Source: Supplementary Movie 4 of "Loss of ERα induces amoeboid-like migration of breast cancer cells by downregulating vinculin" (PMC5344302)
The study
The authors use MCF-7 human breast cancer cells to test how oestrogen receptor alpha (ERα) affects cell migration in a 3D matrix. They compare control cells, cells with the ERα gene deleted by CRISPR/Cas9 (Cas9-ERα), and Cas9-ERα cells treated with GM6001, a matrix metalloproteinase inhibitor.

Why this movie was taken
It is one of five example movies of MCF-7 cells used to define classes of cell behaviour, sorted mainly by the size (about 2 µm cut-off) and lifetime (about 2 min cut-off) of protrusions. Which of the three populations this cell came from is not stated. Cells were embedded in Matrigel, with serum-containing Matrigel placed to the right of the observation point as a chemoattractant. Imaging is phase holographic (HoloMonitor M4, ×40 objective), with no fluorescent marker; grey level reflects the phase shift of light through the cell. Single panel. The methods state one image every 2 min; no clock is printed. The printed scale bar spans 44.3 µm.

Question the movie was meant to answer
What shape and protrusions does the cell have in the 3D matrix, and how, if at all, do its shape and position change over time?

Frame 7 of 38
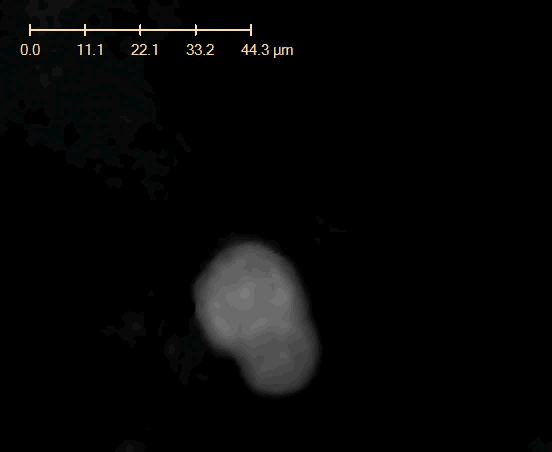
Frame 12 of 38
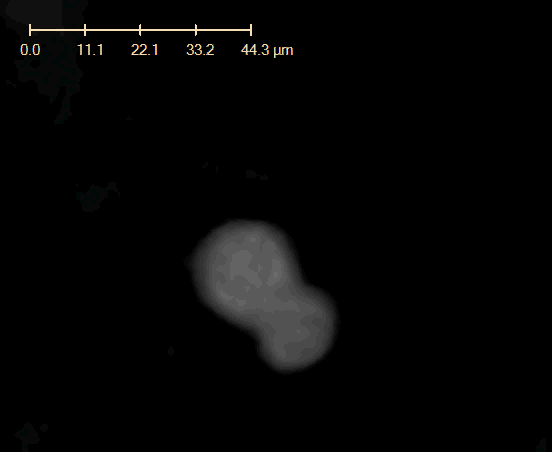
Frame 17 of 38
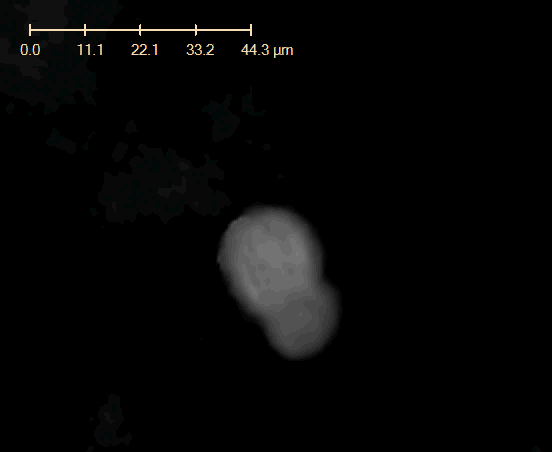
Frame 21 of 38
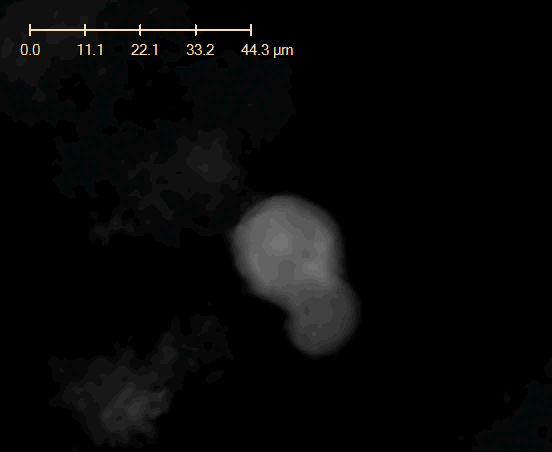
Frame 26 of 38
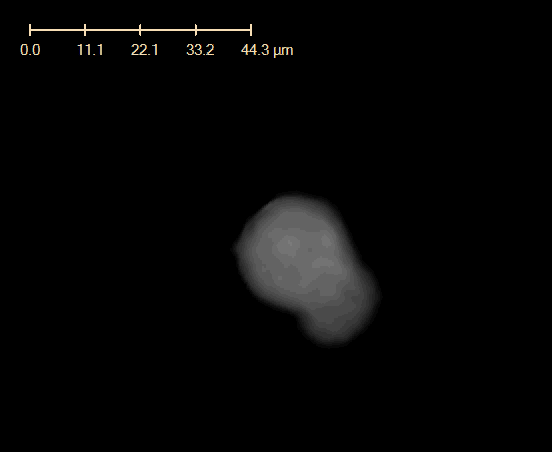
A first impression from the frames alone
The pair moves roughly at right angles to its lobe, so the lobe is not acting as a simple leading edge. Seen in the frames, estimated by eye against the scale bar: from frame 7 to 38 the body moves about 12-13 µm toward the serum and about 15 µm sideways. The lobe moves about 20 µm toward the serum and about 19 µm sideways in the same direction. The sideways motion is opposite to the side on which the lobe sits, so the path is roughly 80-100° from the body-to-lobe axis for most of this time. Established: a cell led by a stable bleb normally moves along the axis of that bleb. Inference: the lobe is either a passive or lateral structure, or the displacement is transport of the gel or field. The earlier account stressed the serum-ward component and hid this; calling the movement amoeboid with the lobe in front is not well supported.

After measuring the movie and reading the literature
Cell's sideways travel is probably field drift
A two-lobed cancer cell shifts across the picture at right angles to its lobe, but in two of the three sister movies where a second object could be followed that object clearly moved with the filmed cell, so the travel here, which cannot be tested directly, is probably mostly drift and does not show which end of the cell leads.

The test that would settle this, a drift-corrected track of the cell in Movie 4, cannot be run, because the movie holds no usable landmark. What follows for that cell is therefore inference.

A cell that migrates behind a large stable bleb should travel along the body-to-bleb axis. In the camera frame this one does not. Two-circle fits show that from frame 7 to 38 the body moves 12.5 µm right and 16.0 up, and the lobe 18.4 and 18.1. The lobe points to the lower right, so net displacement lies about 100° from the axis; none of 26 overlapping six-frame windows falls under 45°. The first reader's measurements are sound. Frame 1 to 2 is a rigid 8 µm jump, frames 2-7 run nearer the axis (32°), and the axis swings over some 29°.

Is it migration? In the second stable-bleb cell, Movie 9, the path is again roughly orthogonal (103°), but a speck apart from that cell moves right with it, 6.8 against 5.4 µm, with correlated steps (r=0.67, p=0.0002). In Movie 6 the cell and an unattached neighbour move together vertically (position r=0.94, step r=0.78). That is 2 of the 3 movies with a second object; in Movie 5 the clipped neighbour is only weakly coupled. Early motion is right and up in 4 of 5 sister movies, Movie 1 being the exception. Four of five Cas9-ERα tracks in Fig. 3a nearly overlap with that heading.

The economical reading, about 65% likely, is that most of Movie 4's displacement is uncorrected stage or gel movement. The path then says little about what the lobe does. The reader was right that the lobe is not shown to lead, and to list transport; a passive or lateral bleb is not shown either, and lobe-led motion hidden by drift is not excluded.

Against this: Movie 6 drifted less than half as far as Movie 4's cell over the same frames; its horizontal coupling is weaker (step r=0.57); the Movie 9 speck tests x only and is lost after frame 33, before much of that cell's travel; control tracks in Fig. 3a and Supplementary Fig. 2a hardly move. I do not claim that the paper's speed difference is false, or that all its movies drift.

The passages and figures read (Figs 3, 7, Supplementary Fig. 2) report no drift control or lobe-path angle. In the nearest opened paper, PMC4328143, the lobe is the front. Nothing new in biology is left, only a caution; full-field raw holograms, comparing every cell in one field, would decide.

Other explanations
1) True migration with a passive or lateral lobe (about 17%): fits the camera-frame track, and Movie 6's smaller drift leaves room for it; against it, objects co-move in 2 of 3 testable sister movies and serum to the right explains 'right' but not 'up'. 2) Lobe-led migration hidden by drift (about 6%): needs drift-corrected alignment, not testable; the uncorrected parallel component is -3.5 µm (CI -11.8 to 4.8), no forward sign. 3) Gel pulled by cells (about 7%): specks and neighbours would also move; zero-lag alternating steps in Movie 6 look more like repositioning jitter, but slow parts are not separated. Remaining 5%: something else. Separate question: the object may be two touching cells rather than a cell with a bleb; not decidable, though in Movie 9 the dimmer lobe passes behind or under the body. Measurement error: rejected, 22 µm greatly exceeds fit error.

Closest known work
Nearest: PMC4328143 (passages opened): defines stable-bleb cells with the large spherical protrusion as the front, 17 µm/min under confinement, non-motile on adhesive 2D substrates. Same: balloon-like shape. Different: here the path is orthogonal and slow (net about 0.33 µm/min if 2 min per frame) and not drift-corrected. PMC4522647 (passages opened): about 40% of confined melanoma cells migrate in the direction of the very large bleb, so bearing one need not mean moving; no orthogonal travel in the passages read. PMC11355451 (not opened, abstract only): stage relocation causes jitter and drift; same kind of artefact, other instrument. PMC3137636 (passages opened): its 'drift' is tracker drift, not relevant. PMC3526591: opened, no match. No critique of this paper's tracks in 5 searches. What is left as new: only the co-motion measured in 2 of 3 testable sister movies, a caution about these recordings and not new biology.

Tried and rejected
Background haze and debris in Movie 4 as landmarks: patches grow, change shape and vanish at frame 23, and the frame 36-38 object moves far faster than the cell. Subtracting Movie 6's drift from Movie 4: rejected, drift differs between experiments. Movie 5 top-edge neighbour: clipped, r=0.40 position and 0.31 steps, inconclusive. Movie 1: about 2 µm net, no drift like the others. Movie 6 neighbour in x: 24 frames, position r=0.39, step r=0.57, weaker than y.

